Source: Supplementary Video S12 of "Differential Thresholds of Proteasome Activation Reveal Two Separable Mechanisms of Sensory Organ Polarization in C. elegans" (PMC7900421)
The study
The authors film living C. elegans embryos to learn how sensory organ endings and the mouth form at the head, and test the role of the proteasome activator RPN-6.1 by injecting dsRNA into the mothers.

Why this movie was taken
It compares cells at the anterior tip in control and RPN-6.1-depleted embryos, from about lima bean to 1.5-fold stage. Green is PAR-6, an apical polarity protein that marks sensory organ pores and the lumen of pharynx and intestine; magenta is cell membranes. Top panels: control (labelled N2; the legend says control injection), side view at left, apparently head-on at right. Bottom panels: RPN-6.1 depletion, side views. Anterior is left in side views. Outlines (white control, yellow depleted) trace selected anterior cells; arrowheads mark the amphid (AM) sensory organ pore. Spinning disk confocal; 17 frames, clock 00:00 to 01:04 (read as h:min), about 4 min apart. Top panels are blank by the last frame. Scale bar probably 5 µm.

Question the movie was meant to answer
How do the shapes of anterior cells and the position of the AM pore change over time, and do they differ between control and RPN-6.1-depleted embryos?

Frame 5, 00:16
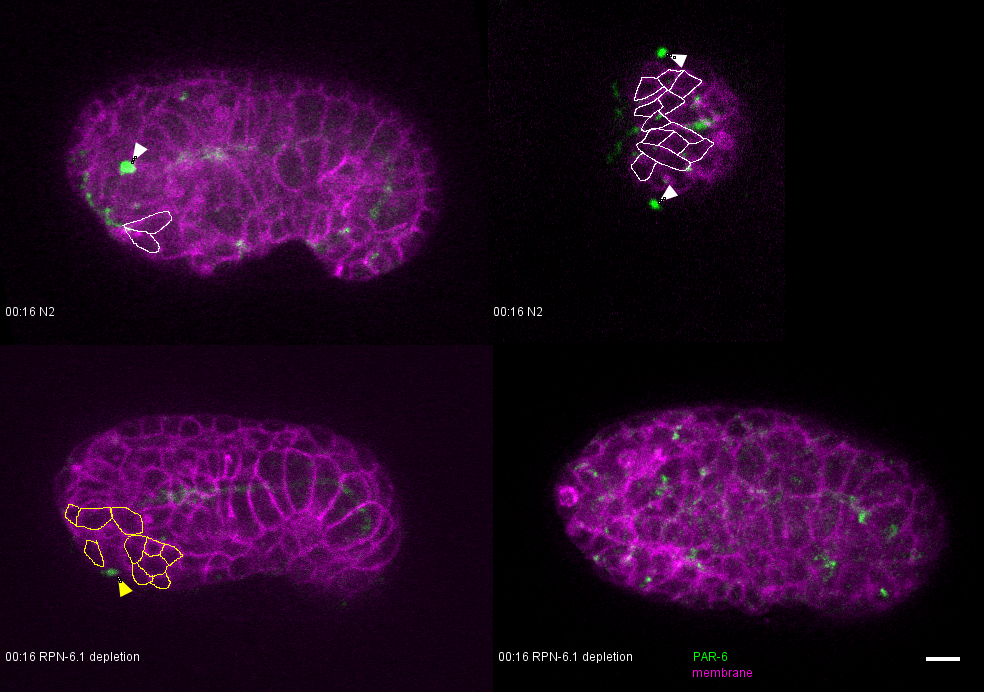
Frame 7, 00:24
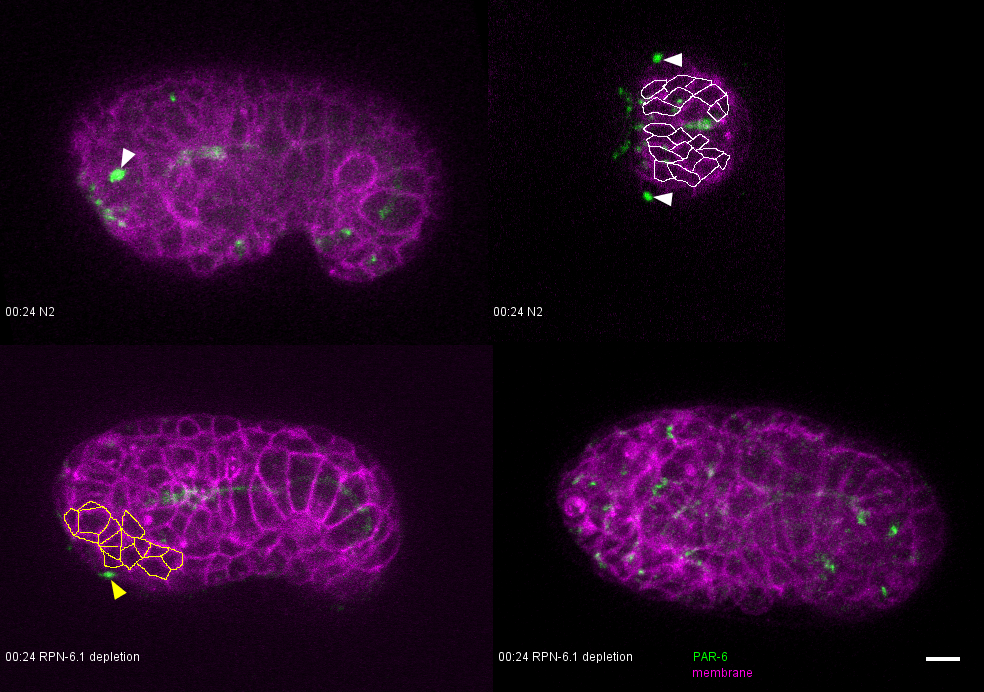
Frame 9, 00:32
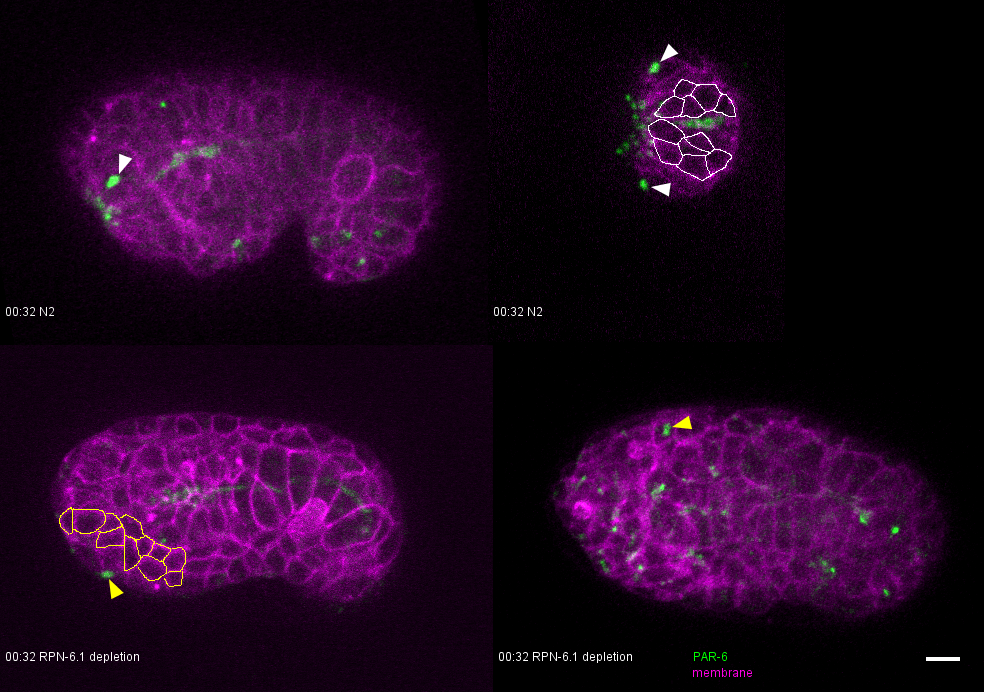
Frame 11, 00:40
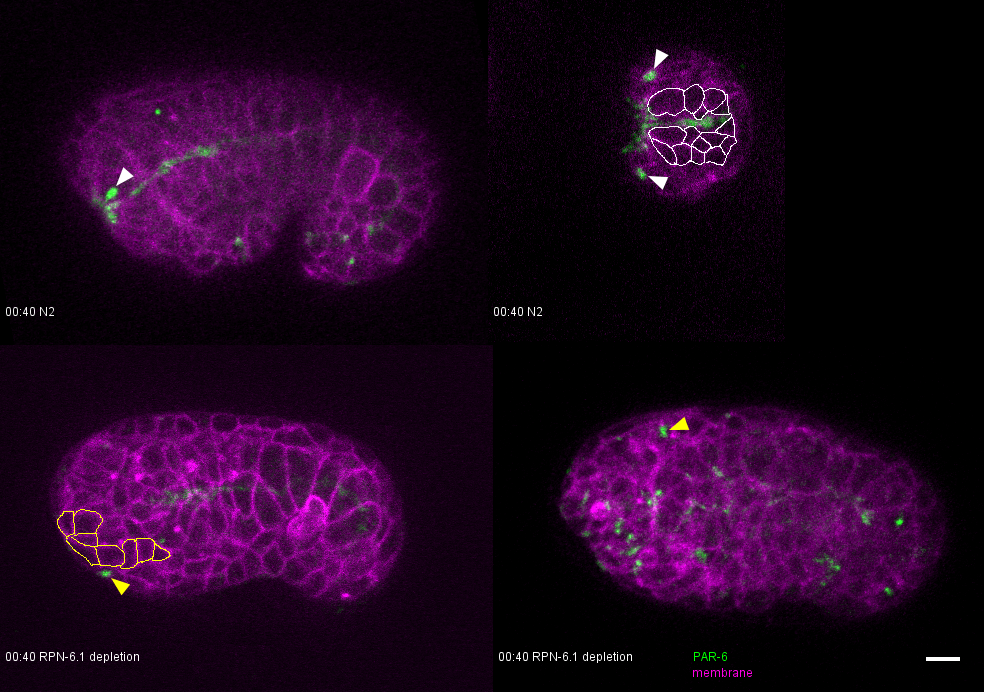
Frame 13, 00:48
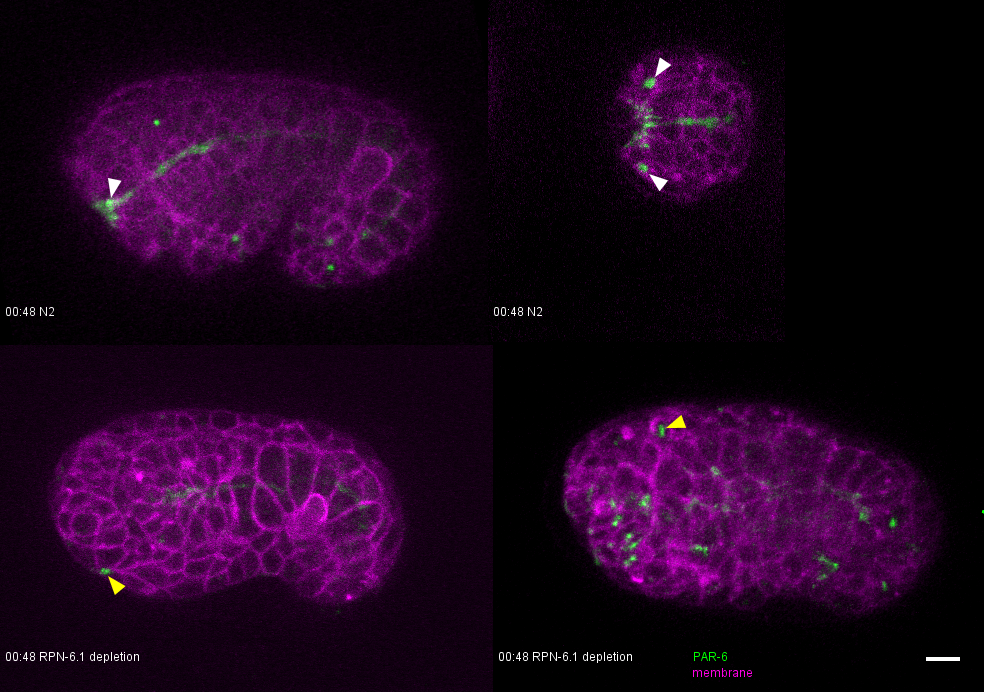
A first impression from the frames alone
Other sensory endings gather while the amphid pore is left behind. Seen in frames: from 00:16 to 01:04 several non-amphid PAR-6 clusters form a row and then a compact group, with outer clusters closing from about 15 to 7 µm apart. The amphid pore, marked from 00:32, stays about 14 µm from the group. Established: amphid tips are attached to migrating epidermis (PMC6400498). Inference: gathering of endings around the mouth and amphid transport may be separable, with the amphid depending more on RPN-6.1. A simple stop of development would not predict continued gathering in the same embryo.

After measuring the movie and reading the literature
Known split: mouth sense organs gather without amphid
In one of the two protein-disposal-weakened worm embryos in this movie, the developing sense organs cluster near the future mouth while one larger organ, the amphid, stays off to the side, a separation the authors already published.

What cannot be tested comes first: this embryo has no epidermal marker, no organ-by-organ labels, no rescue and no frames after 01:04. The cause of the amphid's failure, and whether it is permanent, are therefore inferred.

As the worm's head forms, small apical spots that mark future sense organs converge on the mouth. The reader saw them gather in the second RPN-6.1-depleted embryo while the amphid spot stayed aside.

That holds, in 1 of the 2 depleted embryos in this movie. The outer clusters close from 15.0 to 6.9 µm, and the spread of all anterior signal halves without any tracking. A posterior window narrows early but stays flat while the group compacts. The one visible amphid remains about 14-16 µm away, although it creeps 4.4 µm forward and ends slightly closer. In the first depleted embryo, by eye, the small tip spots stay scattered and fade, and the amphid barely moves. The separation is thus not universal after depletion.

Delay is the main rival. Wild-type amphids also arrive last. At matched gathering they are about 8-9 µm from their midpoint, against 13.8 µm here. Views differ and late catch-up is open, so delay is reduced, not excluded. Video 8 shows the same dissociation in 2 of its 4 depleted embryos, on one side each; the opposite amphid approaches or reaches the group. Wild-type Video 1 does not show it, and Video 9 cannot test it.

The best explanation is the authors' own: apical constriction gathers most endings, whereas the amphid must stay intact and attached to advancing epidermis. Fan et al. (PMC6400498) established that attachment independently. Splitting of the amphid pore is common after depletion, so the marked spot may be a stranded fragment.

None of this is new. The legend of this movie says amphid translocation arrests while 'sensilla pores still migrate to the prospective mouth'. The title announces 'two separable mechanisms', the Results state it, and Figs 5 and 6C illustrate and count it. The reader rediscovered the paper's central claim.

A small wrinkle remains. The main text cites this movie for a complete lack of sensilla movement, which fits the first embryo as far as seen, while the legend fits the second. The paper calls the first embryo both moderate (Fig. 7C) and, in the text, strongly depleted. That is a labelling ambiguity, not biology.

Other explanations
1. Delay plus the normal late arrival of the amphid (Fig. 7A plot; Videos 1): about 20%. For: distance shrinks slightly after 00:48 and the movie ends at 01:04. Against: 1.6-1.8 times the wild-type distance at matched gathering. 2. The marked spot is the stranded posterior part of a split pore: about 25%, compatible with the main explanation; splitting is frequent in the authors' 29-embryo table and seen in Video 8. 3. The epidermal sheet itself fails: about 10%; the paper says it still migrates in modest and moderate depletion (Fig. S1B), but it is unmeasured here. 4. Some gathered clusters are pharynx or arcade apical surface: likely for one or two, unlikely for all. 5. Drift or fading: mostly rejected (stable front edge; posterior window flat while the group compacts after frame 9).

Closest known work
PMC7900421 (source, opened): same claim, same movie; left as new is only a per-cluster measurement in one embryo. PMC6400498 (Fan et al. 2019, opened, search passages only): amphid tips are attached to and carried by migrating epidermis, and partial elt-1 RNAi stops tips where the epidermis stops; the passages read do not treat the proteasome or separate gathering of other endings. PMC6436928 (abstract opening only, not opened): KMN network in collective dendrite extension.

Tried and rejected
Drift, bleaching and display artefact: mostly rejected. Posterior spots ph1 and ph2 as drift references: lost, unusable. Simple delay: not enough alone, not excluded after 01:04. Automated peaks in the first embryo mostly find pharynx and text, so its small tip spots were judged by eye. Outline extraction in Video 8 failed on several frames; only closed ones are used. Peak-to-peak span in Video 1 is noisy, so s.d. and amphid half-distance are used. Spot X near (700,546) may be the excretory pore or the second amphid and is not counted.

